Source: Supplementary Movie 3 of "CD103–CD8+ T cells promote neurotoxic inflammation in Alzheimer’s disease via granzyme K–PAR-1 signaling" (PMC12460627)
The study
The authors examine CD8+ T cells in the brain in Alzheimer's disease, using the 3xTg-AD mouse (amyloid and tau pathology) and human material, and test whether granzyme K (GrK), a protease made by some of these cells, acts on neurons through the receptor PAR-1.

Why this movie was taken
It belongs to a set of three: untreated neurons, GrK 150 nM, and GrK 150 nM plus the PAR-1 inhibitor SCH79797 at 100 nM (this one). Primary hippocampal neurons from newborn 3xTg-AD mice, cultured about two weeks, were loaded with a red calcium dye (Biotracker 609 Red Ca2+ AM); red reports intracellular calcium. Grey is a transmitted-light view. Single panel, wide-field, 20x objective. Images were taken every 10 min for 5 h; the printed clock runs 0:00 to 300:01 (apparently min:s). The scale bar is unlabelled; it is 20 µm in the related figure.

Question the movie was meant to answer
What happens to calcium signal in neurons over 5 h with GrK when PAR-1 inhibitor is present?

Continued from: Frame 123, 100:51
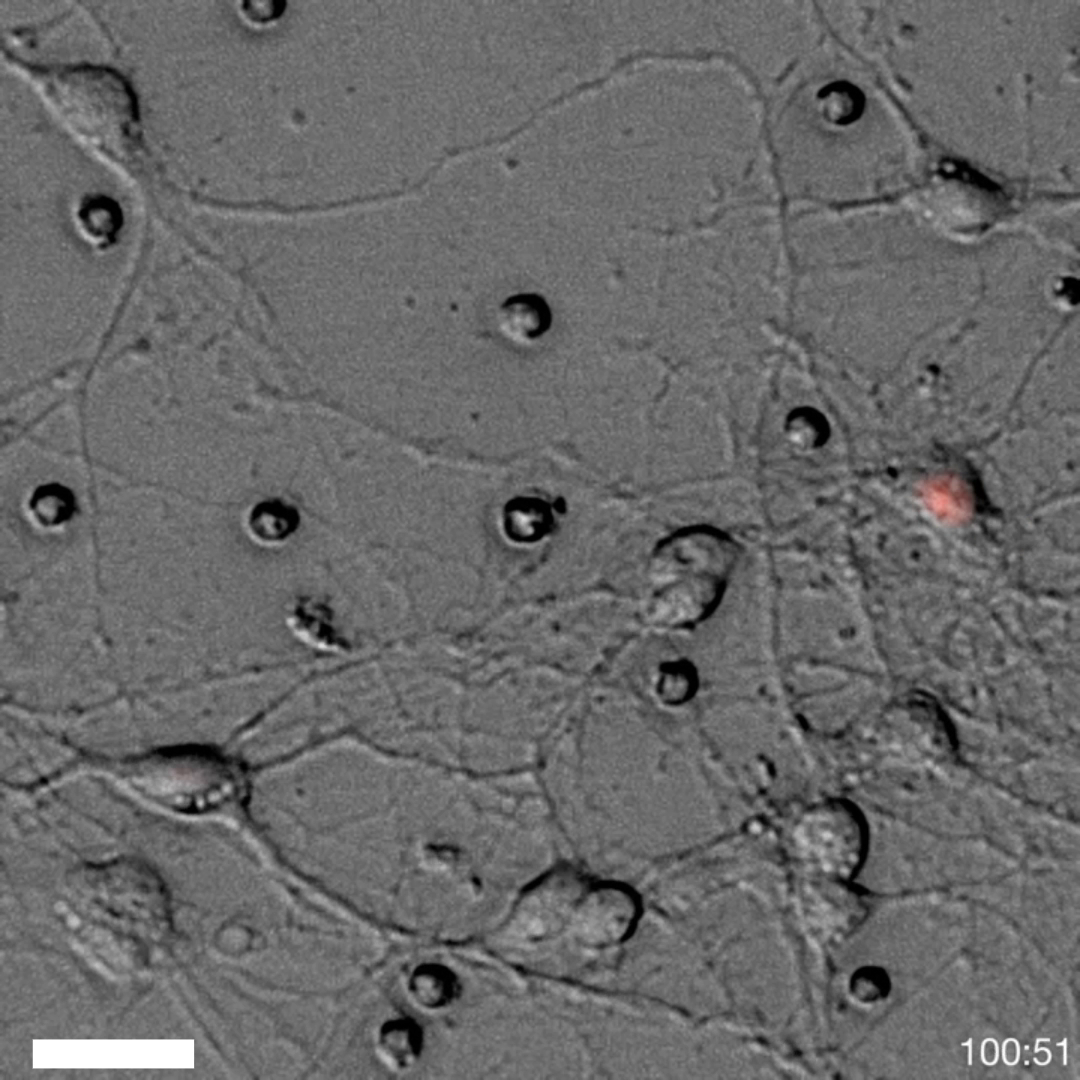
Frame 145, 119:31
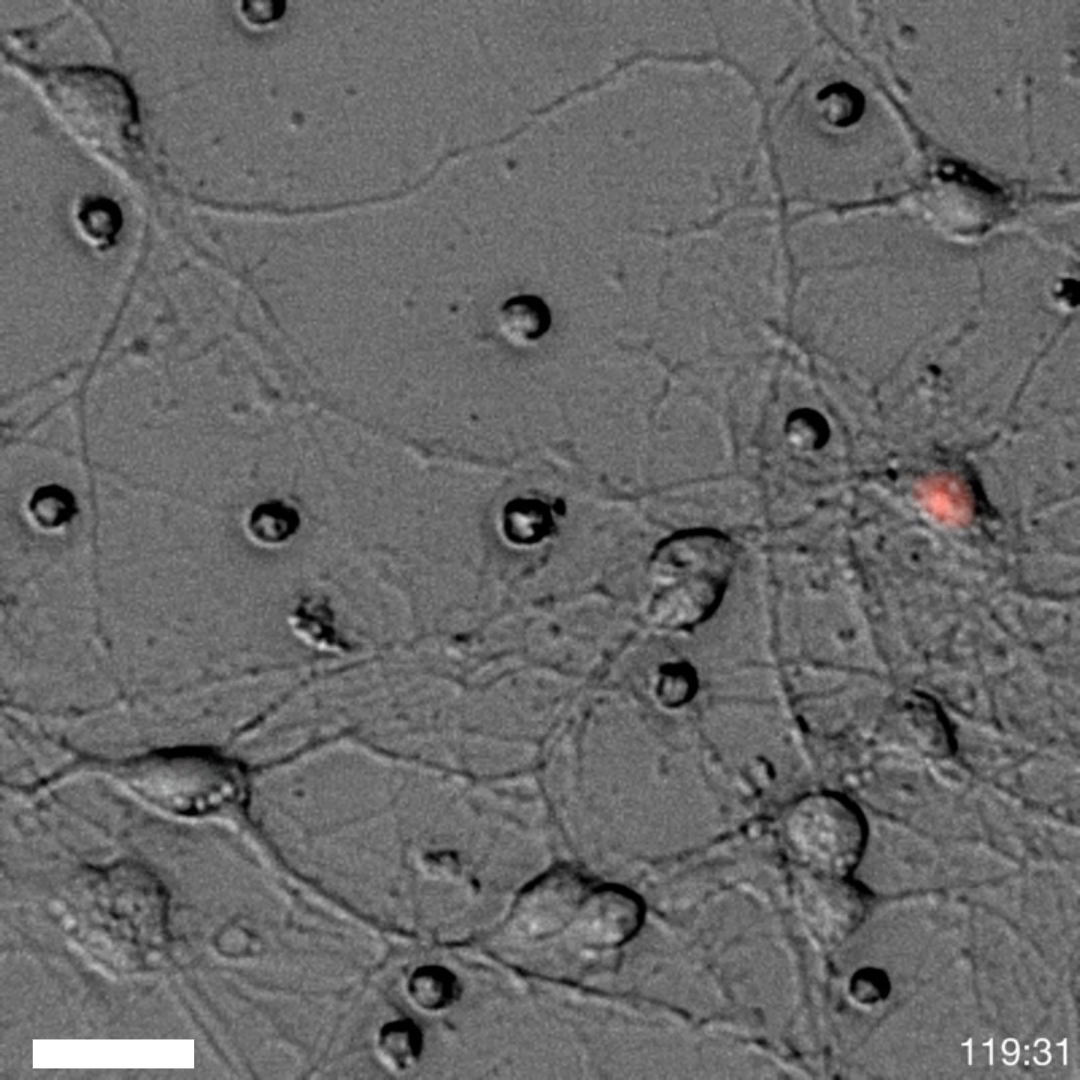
The raised neuron in the crowded cluster is still failing to restore low calcium. Its Biotracker signal rises by about 40% at the next acquisition, near 111 minutes, and the patch widens to about 7 µm, mainly toward the side away from the cell's dark edge. This continues the earlier climb, so entry or store release has not yet come into balance with the pumps, though dye build-up in organelles remains possible.

The spindle-shaped neuron's faint trace is absent from the same acquisition. It may have cleared a small transient or hovered at the display threshold; one blank time point cannot separate these, or exclude a later onset. Sustained loading is so far confined to one cell, as broad PAR-1 blockade would predict.

Lower in the cluster, a granular cell becomes rounder, with a sharper boundary from the cell at the base, probably through cortical tension and weaker adhesion. The raised cell above it narrows and loses its broad, pale flank. Neither shows visible calcium, so these shape changes do not require sustained loading. The main neurites stay continuous.

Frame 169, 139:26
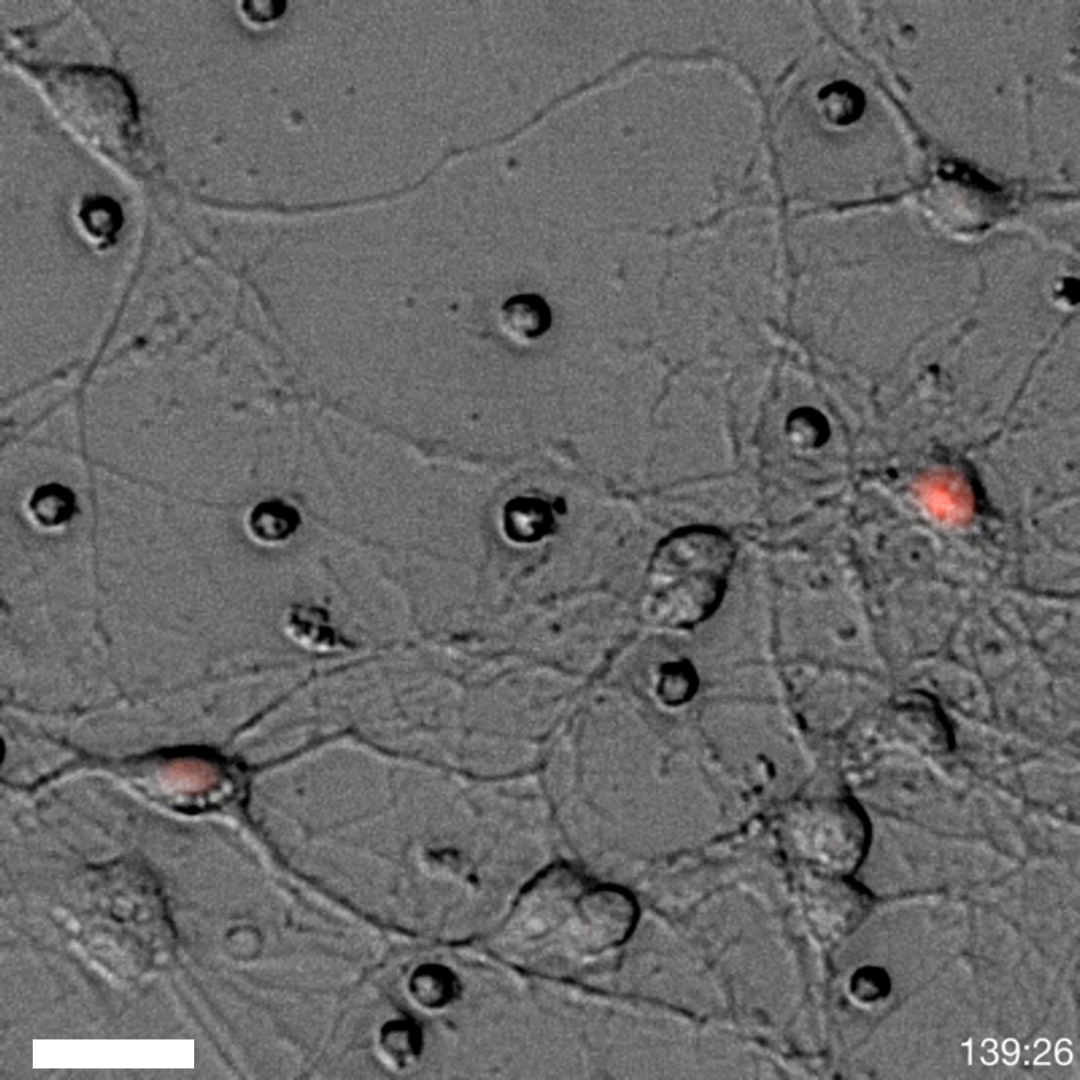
A second neuron is now clearly loading calcium. The spindle-shaped cell regains Biotracker signal at about 121 minutes and roughly doubles it by 131; its earlier faint trace was probably a first, reversible rise or a threshold crossing. The signal fills an oval about 7 µm long in the middle of the cell body, perhaps the nucleus and surrounding ER, while its processes stay below visibility and remain intact. Calcium is therefore rising without visible collapse of the cell.

The distant neuron at the upper edge of the network may be joining, with a very faint somatic trace from about 131 minutes. The raised neuron keeps climbing, gaining over 40% in the interval, so its clearance is still being outpaced. Staggered onsets in separated cells favour individual failure of calcium control over a spreading wave. Incomplete PAR-1 block, inhibitor toxicity or culture stress could each explain this.

The rounded cell low in the cluster loses its sharp upper boundary around 131 minutes, probably relaxing or spreading, without visible calcium loading.

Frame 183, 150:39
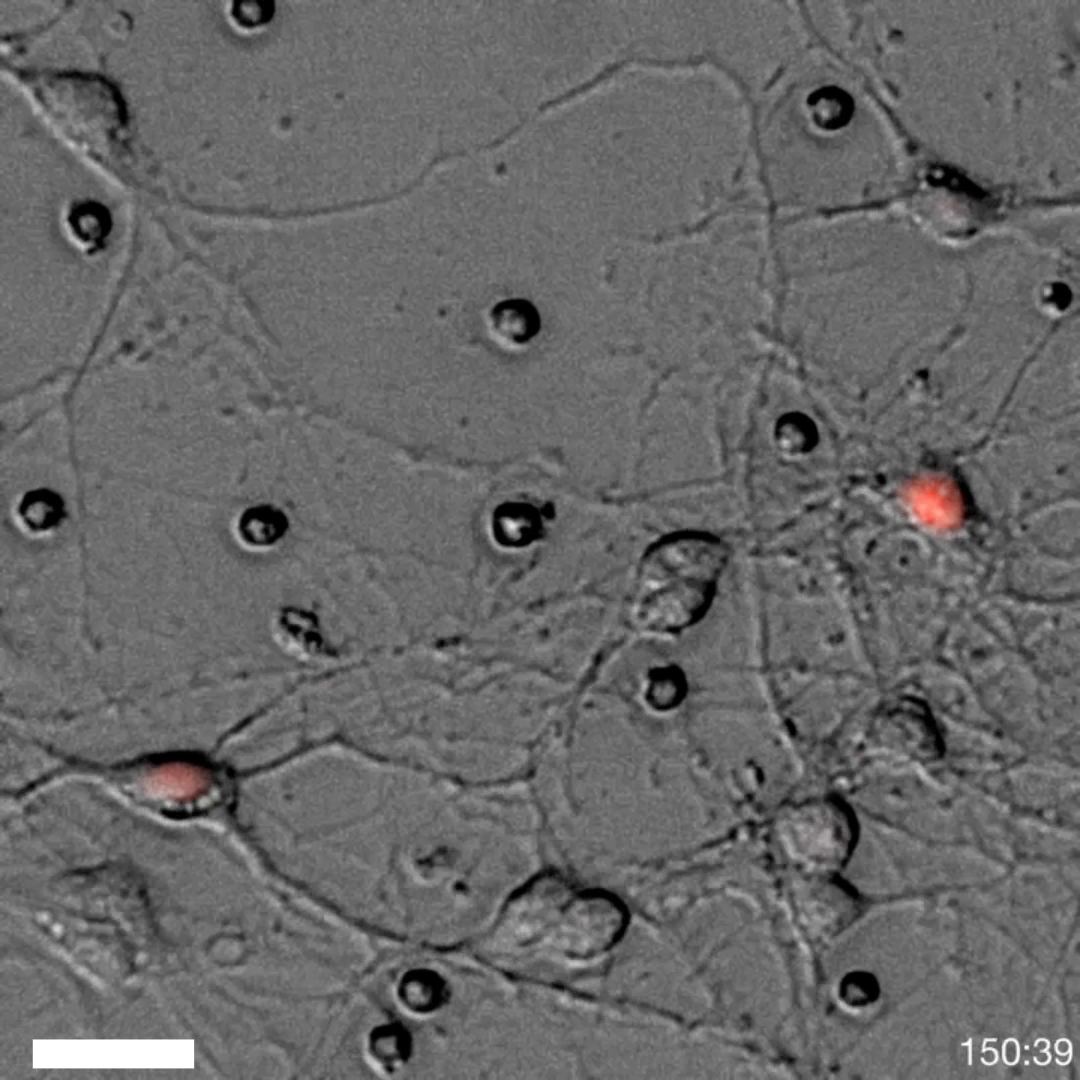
The two loading neurons are not restoring low calcium but keep climbing, without a runaway jump. The raised neuron gains nearly a fifth over the two acquisitions and fills its patch more evenly; the spindle-shaped neuron gains about half as much again, a little stronger toward one end of the oval. Its processes remain continuous and without visible signal, so rising somatic calcium has not yet been followed by neurite breakdown.

The neuron at the upper edge creeps up from its very faint trace, so a slow calcium rise is becoming likelier than threshold flicker. The rounded granular cell low in the crowded cluster gains a barely visible tint at about 141 minutes and again at 150:39, a probable independent onset. Most cells remain below visibility, consistent with broad but incomplete protection, although this movie alone cannot assign that to PAR-1 blockade.

The broad granular cell below the spindle neuron loses its rounded outline and looks flatter, probably by spreading, without visible calcium loading.

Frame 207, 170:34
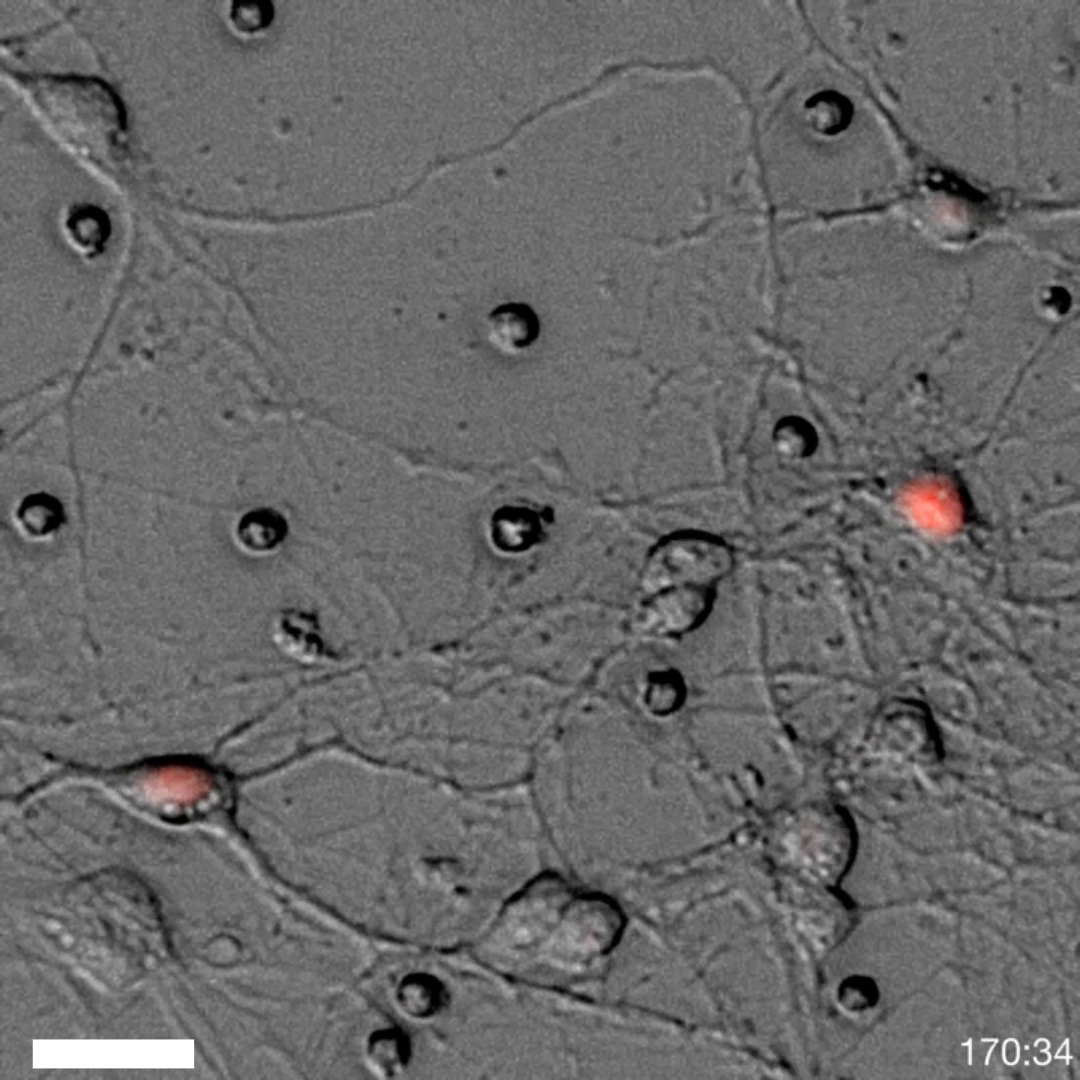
Calcium control is now slipping weakly in more cells. The rounded granular cell low in the crowded cluster keeps its faint Biotracker signal through successive acquisitions and gains small speckles from about 160 minutes, so its onset looks real. Its patchiness could mean calcium, or dye, held in organelles. The neuron at the upper edge more than doubles its weak signal by 170:34, which favours slow loading over threshold flicker. Specks in one of the large paired cells are still near threshold.

The established loaders have not levelled off. The raised neuron gains about 10%, more slowly than before, but the spindle-shaped neuron gains about a third, with its processes intact. Loading therefore deepens in the early cells while others begin separately, so protection looks less complete than before, whatever the cause.

The dark, thick stretch of neurite below the central two-lobed cell thins around 160 minutes, and the lobes then separate further, probably as tension or adhesion shifts. The broad granular cell below the spindle neuron rounds up again, so its flattening was reversible.

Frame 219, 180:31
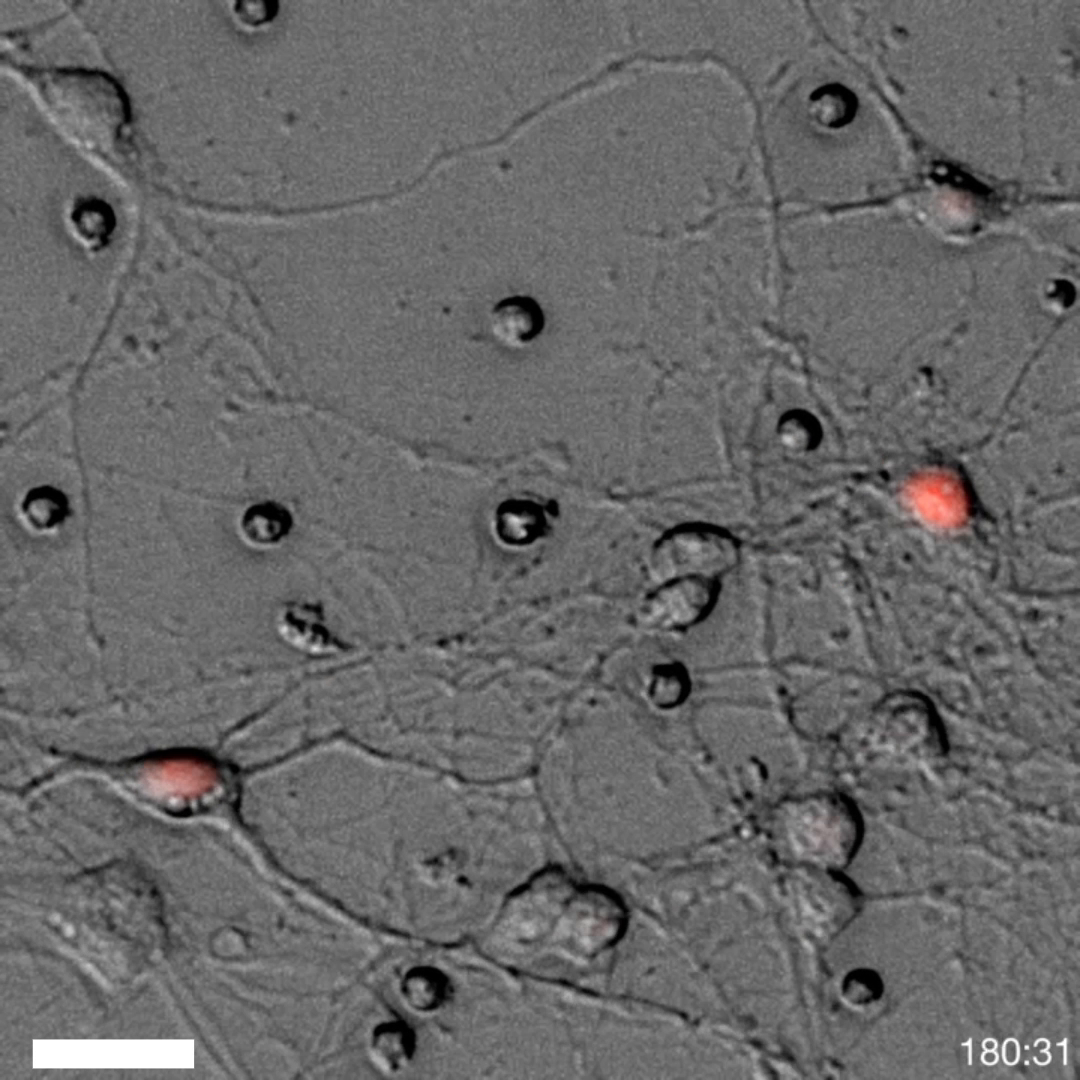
Calcium loading deepens gently at the one new acquisition, at 180:31. The spindle-shaped neuron gains about 15%, its oval filling more evenly, and the raised and upper-edge neurons gain slightly. Clearance is therefore still a little behind entry or release in the early loaders, though dye entering organelles could also push the signal up. In the large paired cells, a faint speck is now visible in one lobe. This makes the earlier trace more credible, but it remains near threshold.

The rounded granular cell low in the cluster rounds up more fully by 180:31, regaining a sharp upper boundary and a clearer neck against the cell at the base. Its calcium signal stays weak and patchy, so cortical contraction and loosening adhesion fit better than calcium overload. Beside it, the lower stretch of a vertical neurite becomes bent and less continuous, perhaps because the rounding cell shifted its attachment. The spindle neuron's processes remain intact, so sustained somatic calcium still has not led to visible neurite breakdown there.

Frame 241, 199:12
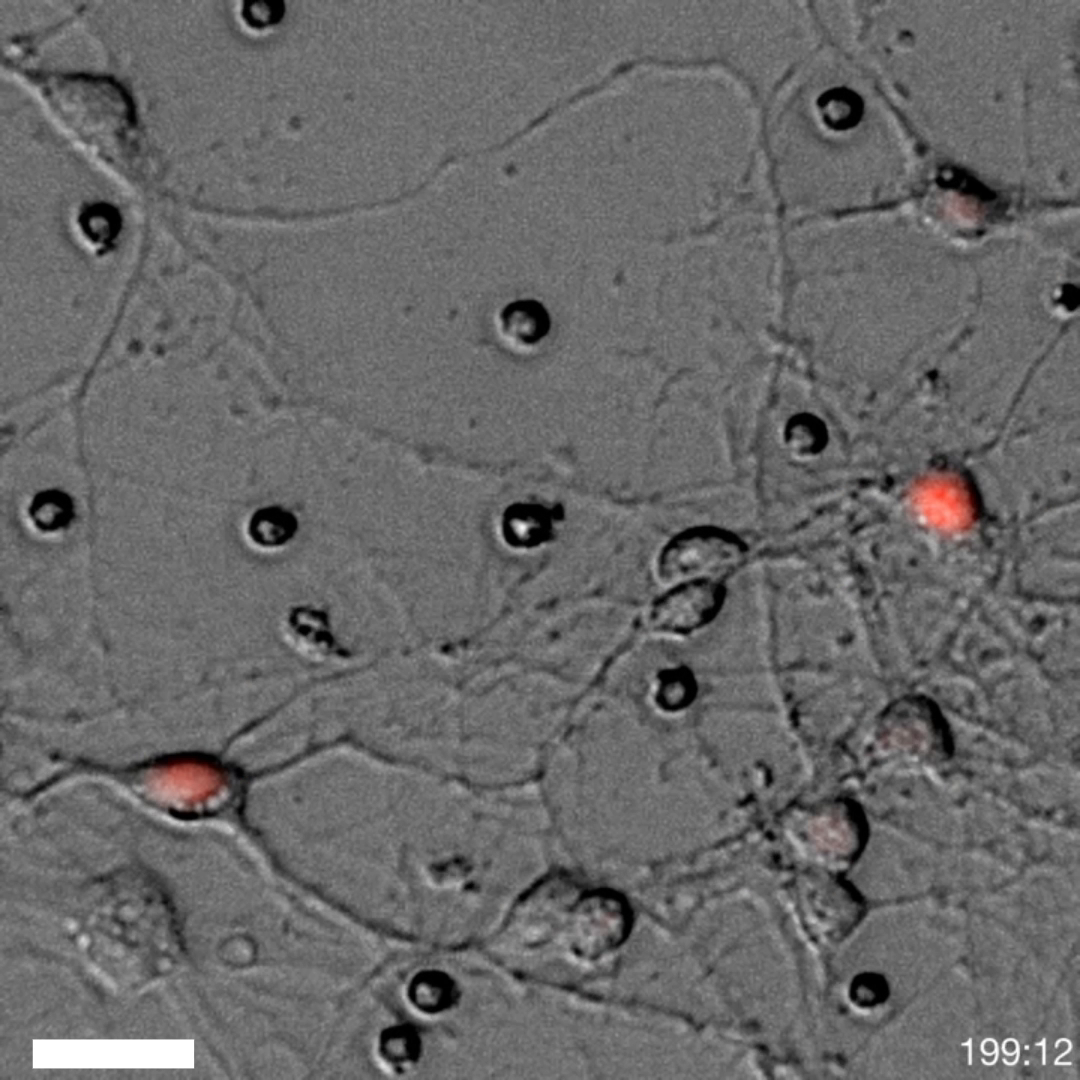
The central two-lobed cell resolves into two separate bodies at about 190 minutes: a bright gap opens along its cleft, leaving a cap-like upper body and a spindle-shaped lower one that draws out toward the neurite below. Two apposed cells losing adhesion or pulling apart under tension fit best; neither shows clear calcium signal.

At the same acquisition, calcium control weakens in another cell of the crowded cluster. The dark-edged raised cell just above the rounded granular one gains a faint, patchy Biotracker signal, a probable onset resting on one image. The established loaders also step up: the spindle-shaped neuron by nearly a third, the raised neuron by about 14%, the upper-edge neuron by about half, and the granular cell nearly doubles. Free spheres change contrast at this step, so refocusing may add to these gains. Loading still advances in many cells at once without touching the silent ones, as expected if protection is partial.

The neurite below the two-lobed pair looks thick and continuous again and the nearby vertical neurite regains its lower stretch, so focus weakens my earlier readings of thinning and shifted attachment. The spindle neuron's processes stay intact.

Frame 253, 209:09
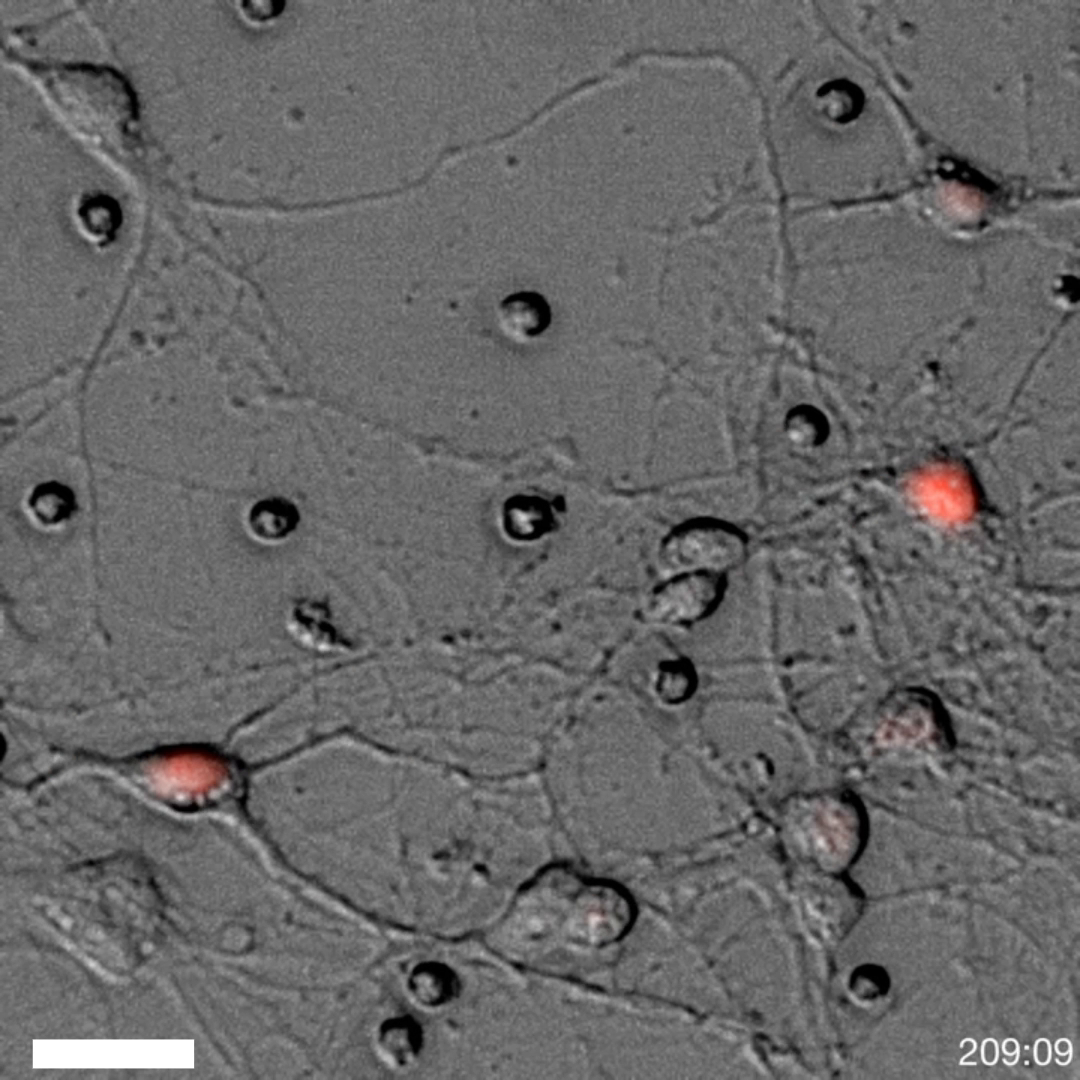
Calcium control is slipping further in the dark-edged raised cell above the rounded granular one. Its Biotracker signal more than doubles at 200:27, as distinct speckles, so its onset now looks real. The speckles favour calcium, or dye, held in ER or other organelles over an even cytosolic flood, although a focus change at the same step may sharpen them. The upper-edge neuron also rises by over 40%, while the raised and spindle neurons gain only a few percent and the spindle neuron keeps its processes. The rounded granular cell stays weak and patchy, and only one of the large paired cells shows specks. Loading thus advances slowly and cell by cell. That fits partial protection, but does not separate residual PAR-1 signalling from inhibitor toxicity or culture stress.

The broad granular cell below the spindle neuron flattens again into an angular outline, without visible calcium, probably through renewed adhesion and spreading. A thin sheet is now visible below the two central cell bodies, perhaps a glial or neuronal lamella newly spread or simply brought into focus.

